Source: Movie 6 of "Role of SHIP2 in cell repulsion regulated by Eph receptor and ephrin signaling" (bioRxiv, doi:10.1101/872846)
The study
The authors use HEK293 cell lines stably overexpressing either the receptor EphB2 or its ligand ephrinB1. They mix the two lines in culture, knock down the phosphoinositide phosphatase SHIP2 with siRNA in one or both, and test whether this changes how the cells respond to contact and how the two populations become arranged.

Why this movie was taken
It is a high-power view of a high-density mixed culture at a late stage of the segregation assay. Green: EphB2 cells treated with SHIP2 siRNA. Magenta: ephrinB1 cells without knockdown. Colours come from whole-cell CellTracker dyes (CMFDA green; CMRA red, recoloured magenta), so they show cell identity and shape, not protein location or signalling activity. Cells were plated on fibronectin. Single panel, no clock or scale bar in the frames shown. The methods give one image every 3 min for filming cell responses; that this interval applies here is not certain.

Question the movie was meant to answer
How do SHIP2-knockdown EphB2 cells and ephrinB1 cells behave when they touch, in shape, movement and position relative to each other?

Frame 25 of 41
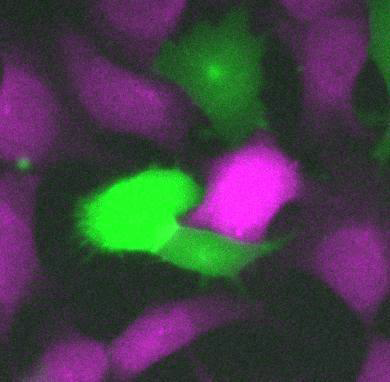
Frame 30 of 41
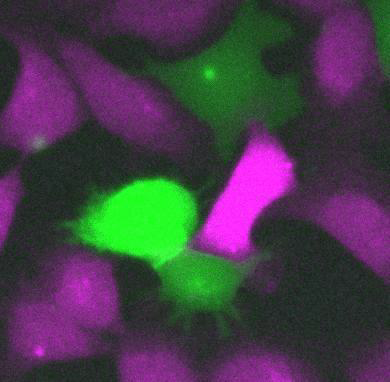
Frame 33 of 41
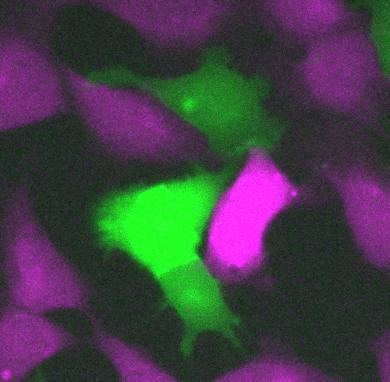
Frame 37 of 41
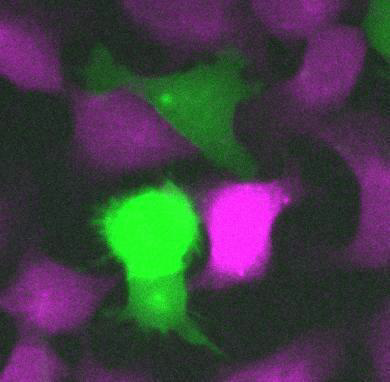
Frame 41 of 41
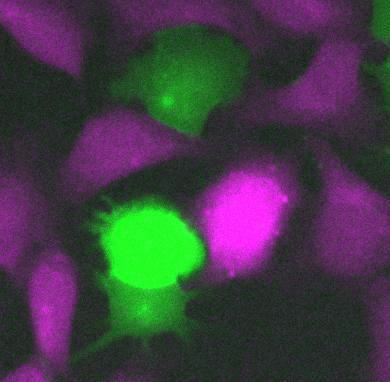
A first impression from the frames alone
Brief EphB2–EphB2 encounters are followed by withdrawal of both cells, once together with the partner cell at the far end. Seen: in frame 33 the compact cell's upper lamella touches the flatter EphB2 cell. By the adjacent frame 34 that lamella is gone, the flatter cell has pulled back, and the lobe on the opposite side of the compact cell has dropped both prongs, though no ephrinB1 contact is evident at its tips. In frame 38 a new spike from the compact cell comes close to the flatter cell's arm, and both are withdrawn in frame 39. Known: HEK293 EphB2 cells can show weak homotypic repulsion (PMC5550979). Inference: a contraction started at the homotypic touch may pass through the stable compact–lobe junction and collapse the lobe, which would explain its apparently contact-free retraction. Chance, normal protrusion cycling or a field-wide disturbance could also explain it. In frames 36–38 the flatter cell's arm also touches ephrinB1, which confounds the second case.

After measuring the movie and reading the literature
Ordinary edge pull-backs after one brief cell touch
One cell's edge briefly met a like cell, both contact edges and an attached partner cell then pulled back, but the partner cell pulled back strongly at least five other times without such a touch, so coincidence is not excluded and no relay between cells is shown.

First, what is missing or went against the claim. The order of touch and lobe collapse cannot be resolved within one interval, and there is no contraction reporter. Of seven large lobe retractions, five had no homotypic touch, one is ambiguous and one followed the touch. An automated score of Movie 5, the same condition, found distant retraction raised in 4 of 8 touch-and-part events and 9 of 21 merges, like control Movie 4 (3 of 9, 14 of 27).

What is seen: a compact EphB2-siSHIP2 cell carries an attached lobe, treated as a cell by the Fig. 4E arrowhead. In frame 33 its lamella joins a flatter EphB2 cell at every threshold; by frame 34 they are at least 15.6 px apart. In that interval the lobe loses 31% of its area and both prongs, its largest fractional loss of 40. No focus, drift or field-wide jump explains it. The second event is not a touch: in frame 38 the spike stops 15 to 19 px short and the lobe does not collapse. So one of two encounters is confirmed.

The evidence for a link deserves stating. Frame 33 alone gives p = 0.025 by time shift, though it was chosen because the lobe collapsed; pooling frames 32 and 33 gives 0.125. Joint loss of the three cells ranks first or fourth of 40 by threshold, and the lobe loss exceeds anything in Movie 2 (maximum 11.6%).

Against it, the flat cell lost more area before the clear touch than after, and if the faint frame 32 contact is real, the lobe lengthened after it. A bright ephrinB1 cell lay against both touching cells in frames 32 and 33, so the confound the first reader saw in the second case is in the first too. Whether ephrinB1 acted on the lobe itself is unsettled: a corner contact is visible but not measured, and tip distance to magenta does not predict lobe loss.

The best reading is protrusion cycling with local contacts, coinciding with one touch. This is inference. The source describes dynamic processes and reduced, not absent, homotypic repulsion in these cells. PMC5550979 already counted collapse after 47% of EphB2 homotypic collisions in mixed culture. Only the relay through the attached cell would be new; it rests on one event in one movie, at about 4%.

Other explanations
Local homotypic repulsion of the two touching edges, lobe coincident (about 18%). For: near-touch loss jumps to 37 to 39%; near loss in separated merges also rises in Movie 5 (8.4% against 6.0%, n = 8) and more in control Movie 4 (12.4% against 3.6%, n = 9), but scoring by separation selects for retraction; published homotypic collapse. Against: the flat cell lost more before the clear touch, both cells were touching ephrinB1, one event; over all Movie 5 merges near loss fell (3.2% against 10.9%, n = 21).
Contraction passing from compact cell to lobe (about 4%). For: size of the lobe loss and same interval. Against: one event, no order resolvable within an interval, no reporter, 5 to 6 of 7 large lobe losses without a touch, no distant excess in Movie 5.
Ephrin-driven collapse of the lobe itself (within the best explanation, not separately shown). For: corner contact by eye, tips 4.5 to 8.9 px from magenta. Against: no labelled lobe pixel within 5 px of the bright cell; paper reports this collapse is reduced by SHIP2 siRNA.
Image artefact, drift, focus or field-wide disturbance (under 3%): checks.

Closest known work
Nearest opened: PMC5550979 (passages), same HEK293 EphB2 line: EphB2 homotypic collisions in mixed culture last 72 min on average and 47% end in collapse (67% in EphB2-only culture; 84% after N-cadherin knockdown). Same: touch then collapse. Differs: no SHIP2 knockdown, no attached third cell. What is left as new is only the untested relay idea.
PMC6546932 (passages): heterotypic collapse and ephrinB1 homotypic repulsion in these lines; no SHIP2, no relay.
PMC4552721 (passages): neural crest collisions shift force from the junction to the free edge; the junction breaks rather than relaying collapse.
PMC4398973 (not opened, abstract opening): colliding hemocytes reorganise actin together through an inter-cellular adhesion; two cells only.
PMC5482063 (not opened, abstract opening): local Plexin-B1 activation gives local retraction and distal protrusion, opposite to distal collapse.

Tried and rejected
Tests the claim needs. (a) Order of touch, compact contraction and lobe collapse: cannot be run, all fall in one interval. (b) RhoA or myosin signal across the junction: cannot be run, dyes only. (c) Lobe loss with and without touch: run, against the claim (5 to 6 of 7 large losses without touch), although frame 33 alone ranks 1 of 40. (d) Distant loss after touches in Movie 5 and control Movie 4: run, no excess. At threshold +20 only 6 merges in Movie 5 (far up 3 of 6) and 16 in Movie 4 (8 of 16). Limits: automated, not eye-checked; in clusters 'distant' is not always an attached partner, so it is an indirect test. In the main movie it gave 2 or 3 merges, of which only frame 33 is the clear compact-flat case; the others (frames 5, 6, 8) are not verified touches, and at +20 far loss was up in 3 of 3. (e) Cultures with no ephrinB1 cells: none available.
Rejected: segmentations in checks mislabelled lobe and compact cell; the gap column of a check is unreliable and was replaced by a check. Frames 1 to 6 have no flat-cell gap. Magenta loss was highest from 32 to 33, one interval before the event. The 'any lobe pixel' distance in a check is 1.4 px in every frame and tells nothing.

